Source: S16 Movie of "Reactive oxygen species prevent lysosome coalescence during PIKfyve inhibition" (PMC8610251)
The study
The authors expose cultured cells to agents that generate reactive oxygen species, with or without inhibition of the lipid kinase PIKfyve, and test what this does to lysosome size, number and movement, and to the microtubules.

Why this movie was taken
It belongs to a control set using paclitaxel, a drug that stabilises microtubules; the companion movies show vehicle and 1 µM paclitaxel. Here RAW 264.7 mouse macrophages were treated with 10 µM paclitaxel for 60 min. Lysosomes (the authors include late endosomes and endolysosomes in this term) were pre-labelled with Lucifer yellow, a fluid-phase dye taken up by the cells and chased into them; it is shown in greyscale. Live spinning disc confocal, single panel, one mid-cell plane, one frame about every 4 s for about 3 min (46 frames; clock at lower right). Scale bar 7 µm. Thin lines are drawn over the image; the legend does not explain them, but lysosomes were tracked in Imaris, so they are probably software tracks rather than cell structures.

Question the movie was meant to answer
How do lysosomes move in macrophages treated with a high dose of a microtubule-stabilising drug, in speed, track length and displacement?

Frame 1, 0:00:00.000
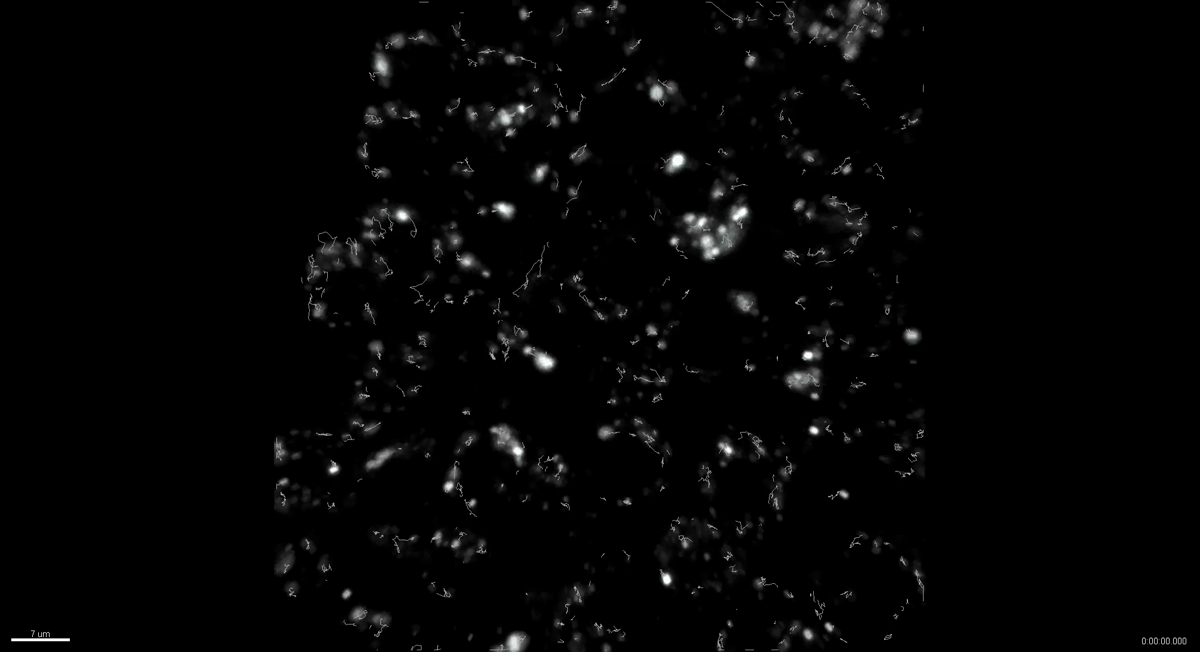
Macrophages constantly drink in fluid and deliver it to lysosomes, so the chased Lucifer yellow now fills the lumens of late endosomes, lysosomes and their hybrids. These organelles normally travel on microtubules: dynein hauls them toward the cell centre, kinesins carry them outward, and frequent switching between motors, pauses and tethering make their paths stop-and-go. Movement brings lysosomes together for fusion, fission and cargo exchange. Paclitaxel binds β-tubulin within the polymer, suppresses growth and shrinkage, and at high doses commonly bundles microtubules away from the centrosome. The tracks therefore remain, but their dynamics and layout are probably altered; the movie asks whether motors can still move lysosomes along them.

After 60 min in drug, the macrophages still hold many separate, dye-retaining lysosomes. Many sit in arcs around dark areas that are probably nuclei, while a few cells pack bright lysosomes into tight clusters. Brightness differs widely, reflecting uneven dye load, organelle size or focal depth. If the lines are tracks, their presence at time zero means they summarise later movement: most are short and tangled, suggesting confined jiggling, but a few run several micrometres, suggesting directed transport persists. Neither the arrangement nor the motility can be assigned to paclitaxel without the vehicle movie.

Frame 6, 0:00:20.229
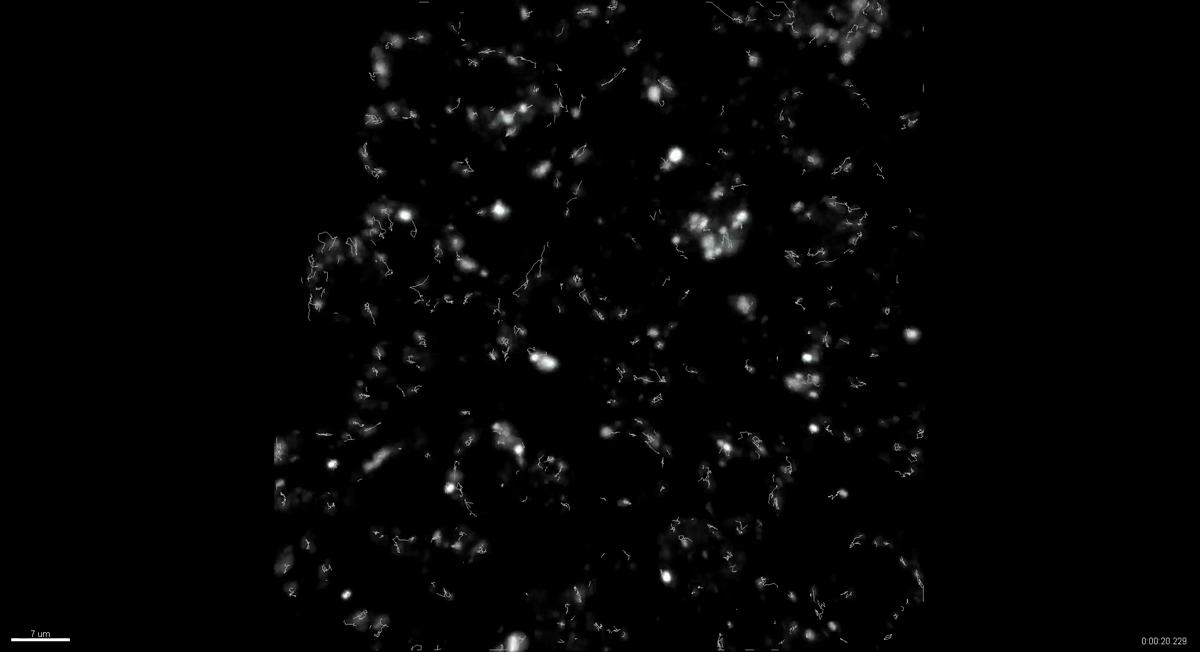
Most lysosomes are being held within small territories rather than carried across the cells. Over 20 s a typical one ends up about 0.3-0.4 µm from where it began, some bright ones reach 0.7 µm, and the arcs and tight clusters keep their shape. Neighbouring lysosomes shift in different directions, so this is organelle movement rather than drift of the field. Such net progress, a few hundredths of a micrometre per second, is far below the 0.2-1.5 µm/s reported for motor-driven phagosomes (PMC11130734). Opposing motors, tethers to ER or actin, and crowding could each produce this, and 4 s sampling can miss brief back-and-forth runs.

One clear exception is an approach. A small lysosome travels about 0.9-1.2 µm toward the side of a large bright one, and their centres close from about 2.3 to 1.6 µm until they touch. They may be docking, but overlap in one plane does not establish fusion. In the densely packed cell, lysosomes jostle within the cluster without dispersing. The lines stay fixed while the lysosomes move, supporting their reading as whole-movie tracks.

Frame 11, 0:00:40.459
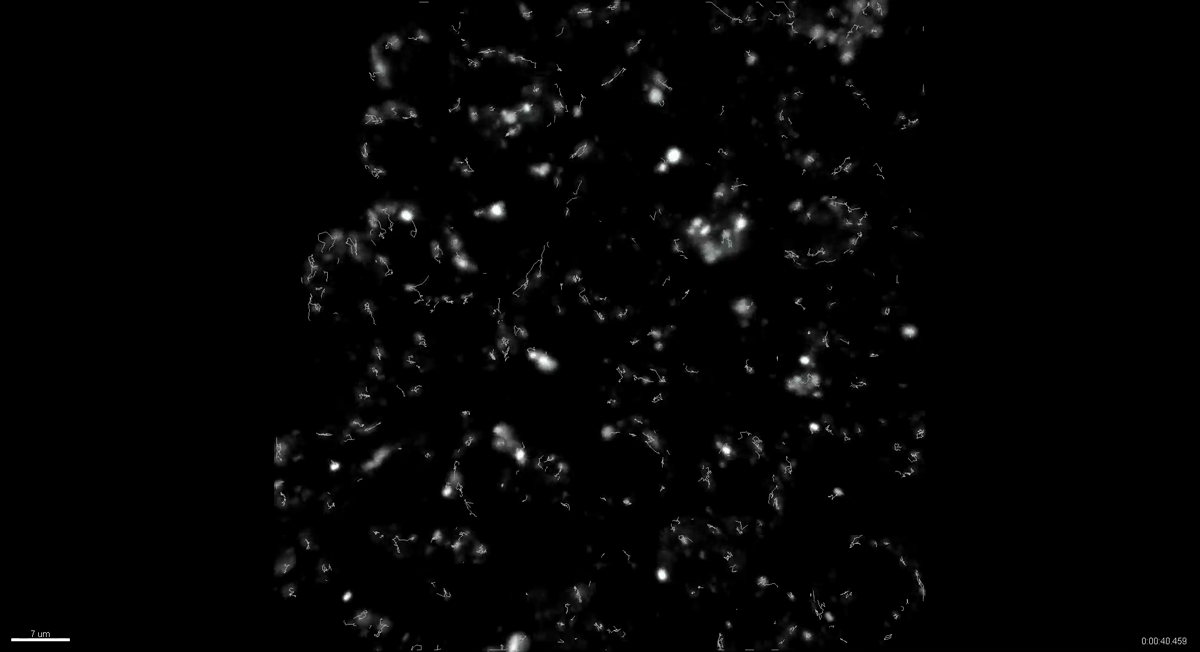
The lysosomes remain mobile but mostly confined, so a second 20 s adds little net travel. Bright, isolated lysosomes finish roughly 0.2-0.7 µm from where they were, in differing directions, while the perinuclear arcs and the dense cluster stay in place. Inside that cluster the bright lysosomes still change their spacing, so they are not rigidly locked together; short motor pulls, tether slack or jostling in the cytoplasm could all produce this.

Contacts between lysosomes are also changing. Beside one very bright lysosome, a faint companion sharpens into a distinct spot and their centres part from about 1.6 to 2 µm, showing two separable bodies rather than a completed fusion. The small lysosome that had just reached the large one now holds a steady distance of about 1.6 µm, centre to centre, as docked organelles would. Another bright lysosome seems to gain a side projection, but a small faint lysosome already sat apart on that side at the start, so the two have more likely come into contact than put out a tubule. In a nearby chain, a small lysosome stops being distinguishable as its larger neighbour elongates: docking, fusion and loss from the plane are all possible. No clear long-range run stands out, though brief reversals may fall between samples.

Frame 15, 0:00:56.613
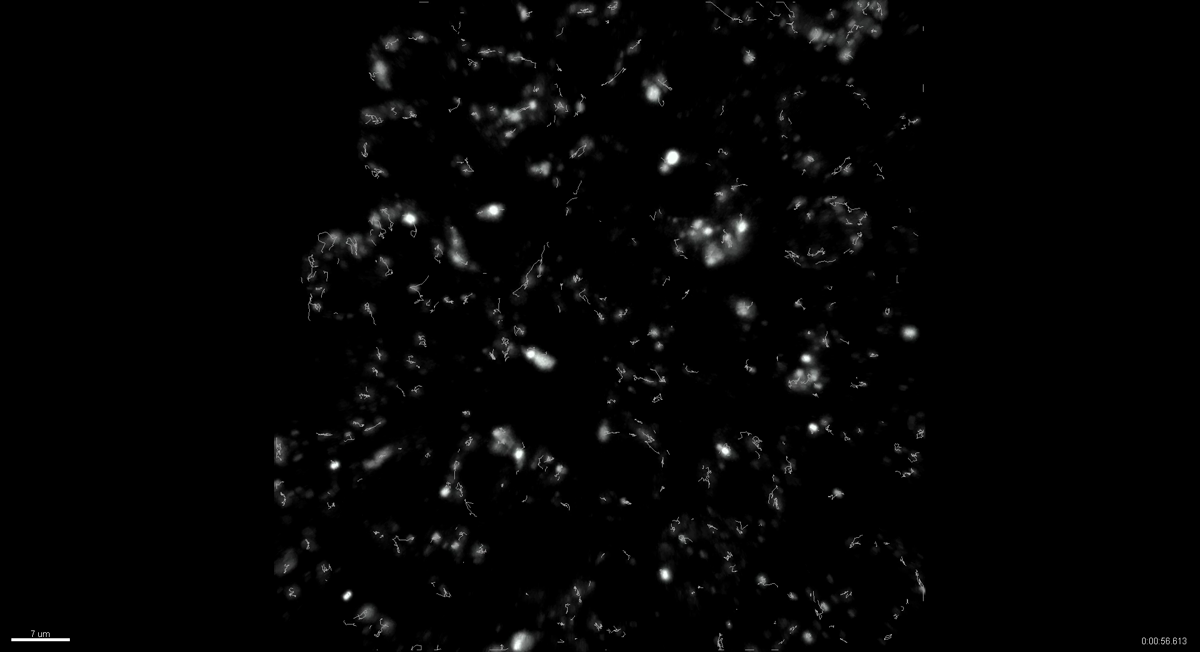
The lysosomes keep remodelling their contacts while travelling little. The side projection on one bright lysosome shortens over about 16 s into a compact oval, while the body shifts roughly half a micrometre toward it. A retracting tubule or a small neighbour drawn against the larger organelle could explain this; the dye fills both lumens, so it cannot show whether membranes fused.

Beside the brightest lysosome, the companion that had sharpened earlier closes in again and becomes harder to separate, fitting repeated touching better than a settled separation. In another pair, the smaller lysosome instead becomes more distinct at the end of its elongated neighbour, so these two lumens probably have not merged, though focus may contribute.

Other bright lysosomes again gain only about 0.3-0.6 µm, and the dense cluster rearranges locally without dispersing. Short motor pulls plus tethering remain plausible; whether paclitaxel restricts travel still needs the vehicle comparison.

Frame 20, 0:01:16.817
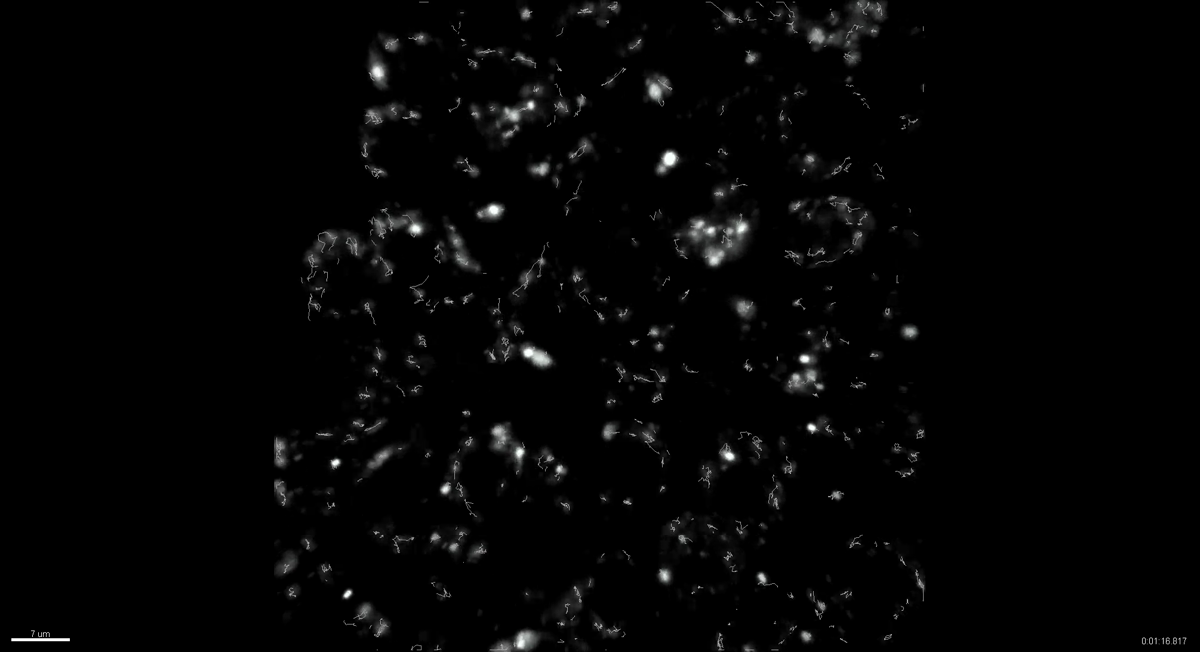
At least two lysosomes now make sustained directional progress, so confinement is not absolute. Beside a perinuclear arc, a bright lysosome creeps about 1.4 µm in nearly one direction over 20 s, without clear reversals and faster than most of its neighbours. In another place, a small dim lysosome advances about 0.8 µm along one of the longer drawn lines, which supports reading the lines as tracks. At 0.04-0.07 µm/s both are slower than the motor-driven phagosomes measured elsewhere and nearer the pace below 0.1 µm/s of phagosomes carried by dynamic microtubules (PMC11130734). A motor pulling against tethers, short runs hidden between samples, or a lysosome carried on a shifting microtubule could each explain it; paclitaxel should make carriage by growing or shrinking ends less likely.

Nearby, one end of an elongated lysosome, or a chain of touching ones, reaches roughly a micrometre farther. Macrophage lysosomes can be drawn into tubules along microtubules, but a neighbour joining the end would look alike here.

The companion of the brightest lysosome stays against it, their centres a steady 1.5-1.6 µm apart, which favours a lasting contact over fusion or release. Elsewhere, a diffuse lysosome sharpens into a bright spot, probably by moving into focus rather than gaining dye. The dense cluster stays together.

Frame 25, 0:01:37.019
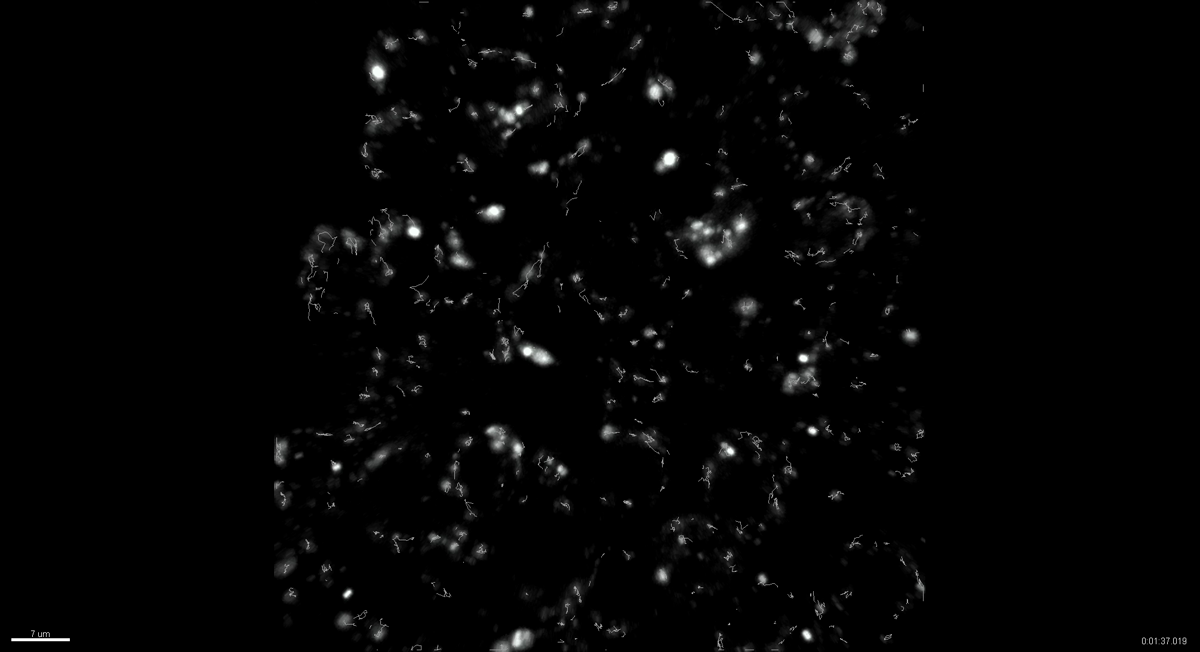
A bright lysosome is drawn back toward its larger neighbour, reversing an earlier outward trip. Having edged out by a little over a micrometre during the first minute and paused, this spot now returns about 1.6 µm along much the same line in 20 s, and the gap between the two centres shrinks from about 2.4 to 1.45 µm. Travel out and back on one path is what opposing motors on a shared microtubule would give, though an elastic tether could also pull it home.

The lysosome that made the directed creep has largely stalled: beside its perinuclear arc it gains only about 0.4 µm, against 1.4 µm before. Progress followed by a near-stop fits transport interrupted by tethering, crowding or motor detachment. The small dim lysosome on the long line keeps going, another 0.9 µm in the same direction. Most other lysosomes shift by half a micrometre or less, and the dense cluster holds together.

The elongated structure nearby gradually shortens and resolves into two compact, adjoining bodies. This makes a chain of touching lysosomes more likely than the single extending tubule considered earlier, although a tubule retracting or dividing would look similar. In another cell, a loose group of lysosomes spreads briefly, then draws into a rounder cluster. The brightest lysosome and its companion stay adjacent but distinguishable, still without evidence of fusion.

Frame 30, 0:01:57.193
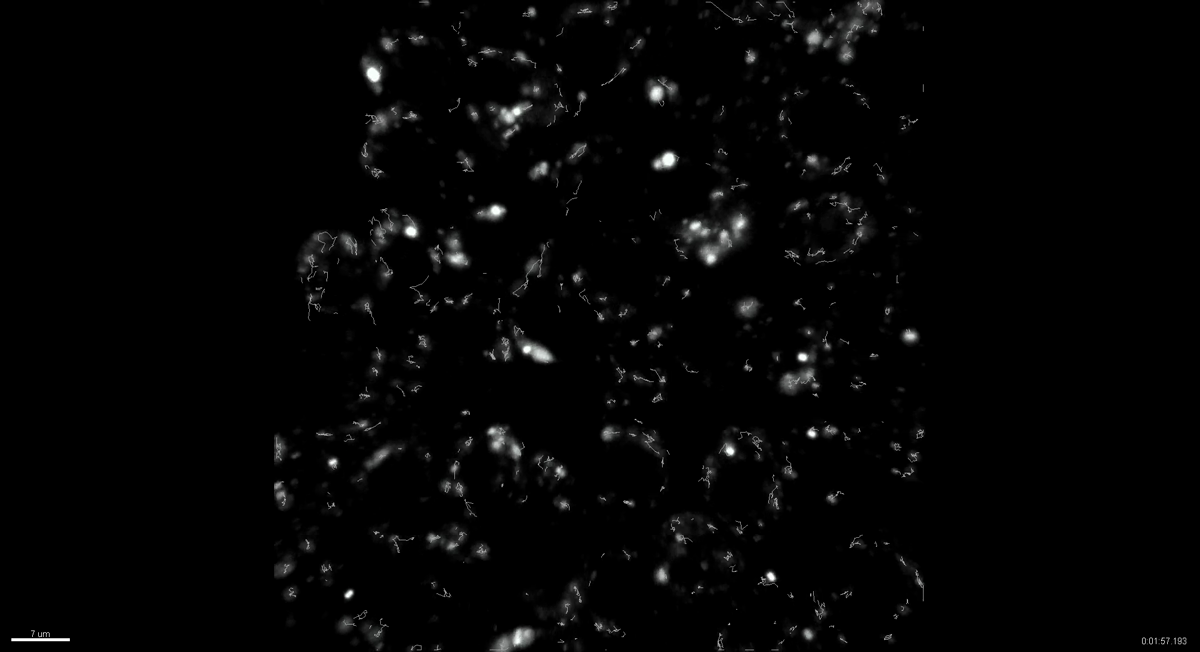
The lysosomes stay mainly confined, but a few dim ones move in file along a common path. The small dim lysosome on the long line advances another 0.9 µm while fading, and a larger dim one behind it covers a similar distance in the same general direction. Matching pace suggests a shared track or bundle, though a slow shift of the surrounding cytoplasm would also carry them together. The bright lysosome that crept and then stalled beside its perinuclear arc gains only about 0.4 µm, so its directed phase has not resumed.

In another cell, a dim lysosome hardly moves until the last 4 s, then appears much brighter and about 0.8 µm away. Entry into the focal plane explains the brightening better than new dye; the step would need about 0.2 µm/s, within the range of motor-driven transport, if it is one and the same lysosome.

The companion of the brightest lysosome swings around it by roughly 20° while their centres stay about 1.4-1.5 µm apart. Pivoting at a fixed distance favours a flexible tether or docking contact over both release and fusion. Another bright lysosome shifts about 0.3 µm with a dim tapered tail, either a tubule or a small neighbour partly uncovered.

The dense cluster rearranges only internally. Some perinuclear arcs look fuller, probably as lysosomes enter the plane, since no stream of them is seen arriving from elsewhere.

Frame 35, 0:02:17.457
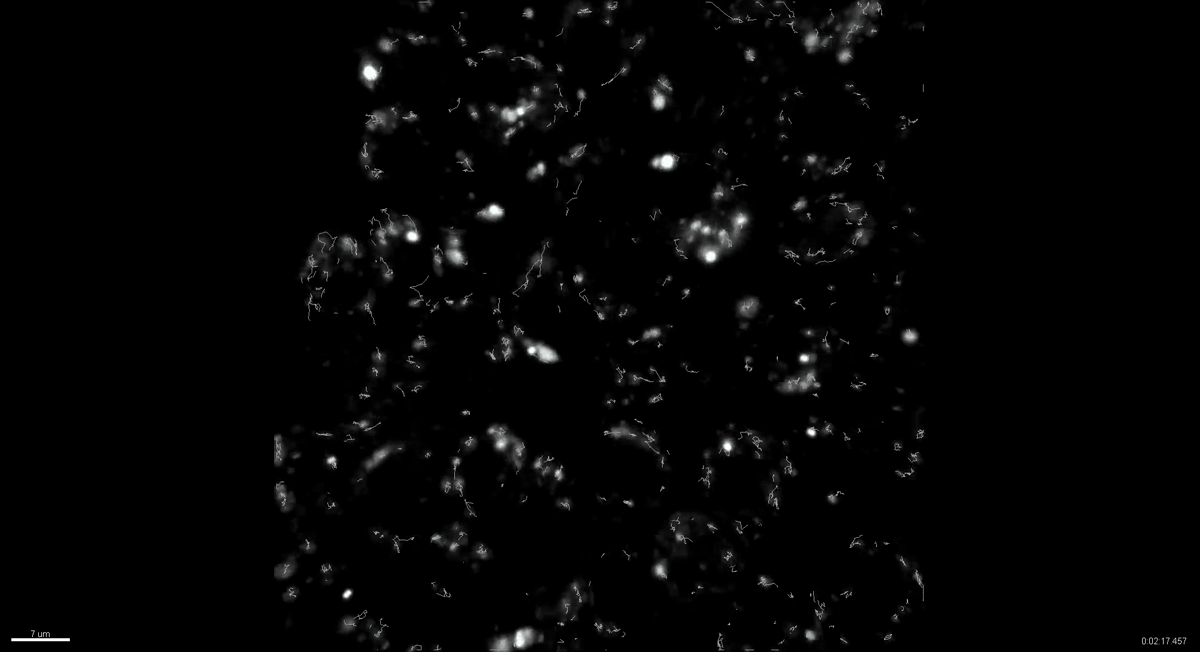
The lysosomes still trade small steps rather than travelling far, and linked ones can move together. The large elongated lysosome and the bright spot at its end shift about 0.7 µm in the same direction with their spacing unchanged at about 1.8 µm, so they are probably docked to each other or pulled by a shared load of motors. In another cell, a bright lysosome slides about 1 µm away from its small neighbour over several frames, lengthening slightly along its path. This slow, one-way progress fits motor pulling against tethers or crowding. The larger dim lysosome on the long line also continues, about 0.9 µm farther along.

The lysosome that had just stepped and brightened fades within about 4 s, and the dim remnant lies where the dim lysosome had been before the step. A brief visit to the focal plane is the likeliest cause, so that step cannot be counted as lasting travel; rupture or exocytosis could also release dye, but no cytosolic glow or spreading puff is visible and a dim lysosome remains.

The companion of the brightest lysosome keeps pivoting around it at a nearly constant distance, still distinguishable. The dense cluster only reshuffles internally, with no dispersal or inward collapse.

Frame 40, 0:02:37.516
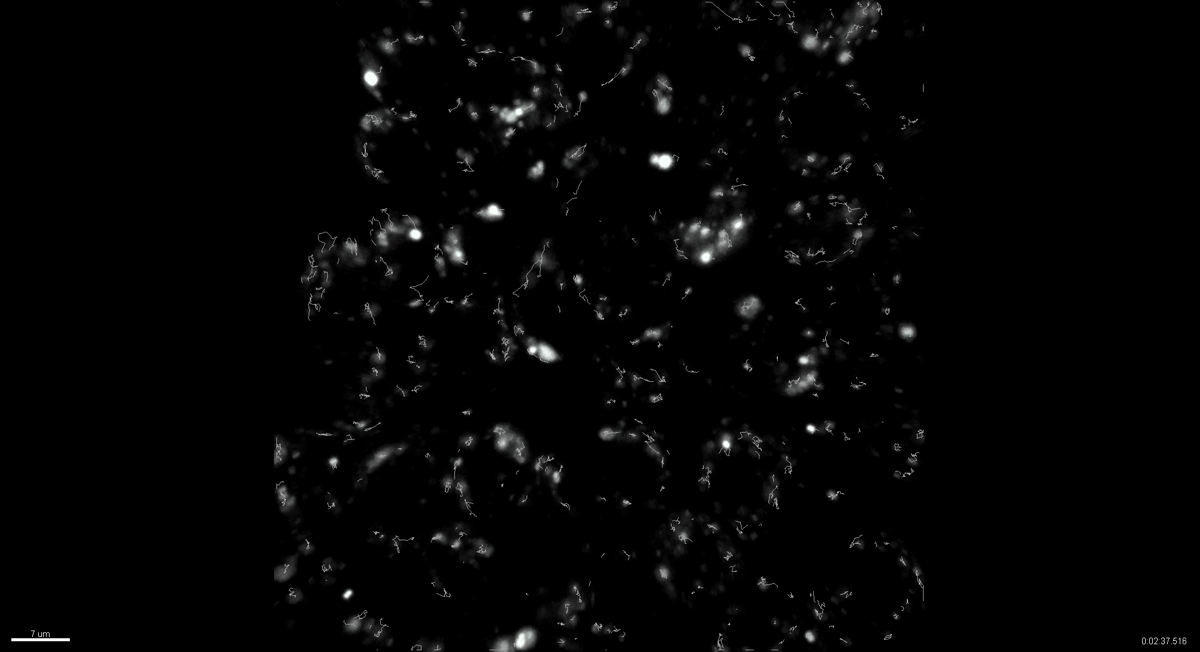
The lysosomes stay largely confined, and one on a perinuclear arc reverses course. This diffuse lysosome had stretched and shifted about a micrometre along the arc over the previous 20 s; it now slides back roughly 1-1.5 µm toward the end of the arc, becomes compact and more distinct, and finishes close to where it sat 40 s ago. At about 0.05-0.08 µm/s its pace resembles the earlier creeping lysosome, but the two trips nearly cancel. Opposing motors on one microtubule, or recoil of a tethered lysosome, would explain it; as its outline is soft, a tubular lysosome shortening from one end, or a neighbour passing through the plane, could look similar.

The bright lysosome that had slid away from its small neighbour stops and dims, and the larger dim lysosome on the long line also comes nearly to rest, so directed movement again ends in pauses. Several bright lysosomes elsewhere shift only about 0.4-0.7 µm, in differing directions. The elongated lysosome and its docked neighbour, which had moved together, now pause together, supporting a stable link. The brightest lysosome keeps its companion alongside. In the dense cluster, lysosomes close some of the gaps between them without leaving; closer packing or vertical shifts could both contribute.

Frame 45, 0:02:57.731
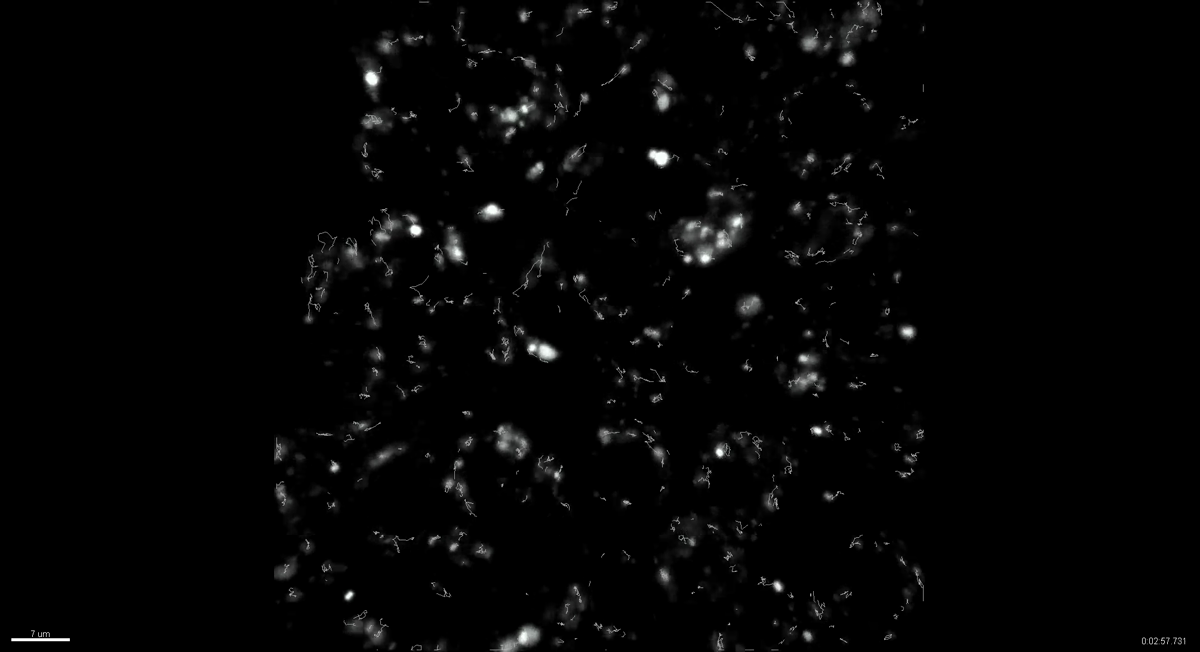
Most lysosomes remain mobile but confined as the movie ends, with directed movement in a few. The longest shift belongs to the lysosome that earlier brightened for a single sample. It had stayed as a dim spot, and now moves about 1.9 µm in 20 s, including about 0.8 µm within one 4 s step as it brightens. That step, near 0.2 µm/s, reaches the lower end of motor-driven phagosome speeds measured elsewhere (PMC11130734), so brief faster runs probably do occur, partly in and out of the plane. The brightening is focal entry rather than sudden dye gain, since its dim image was already there.

In one perinuclear arc, a bright lysosome shifts about 1.2 µm over 20 s, or roughly 0.06 µm/s, close to the earlier creeping lysosomes. The brightest lysosome moves about 0.6 µm with its companion alongside, so the two probably stay docked, whereas the large elongated one and its neighbour remain nearly paused. Another lysosome brightens at the dense cluster's edge, probably also entering the plane. In another cell, an elongated group resolves into separate spots, suggesting touching lysosomes rather than one organelle.

Over three minutes, these lysosomes show local stepping, lasting contacts and occasional slow travel. Only the vehicle and 1 µM movies can show whether paclitaxel changed that.

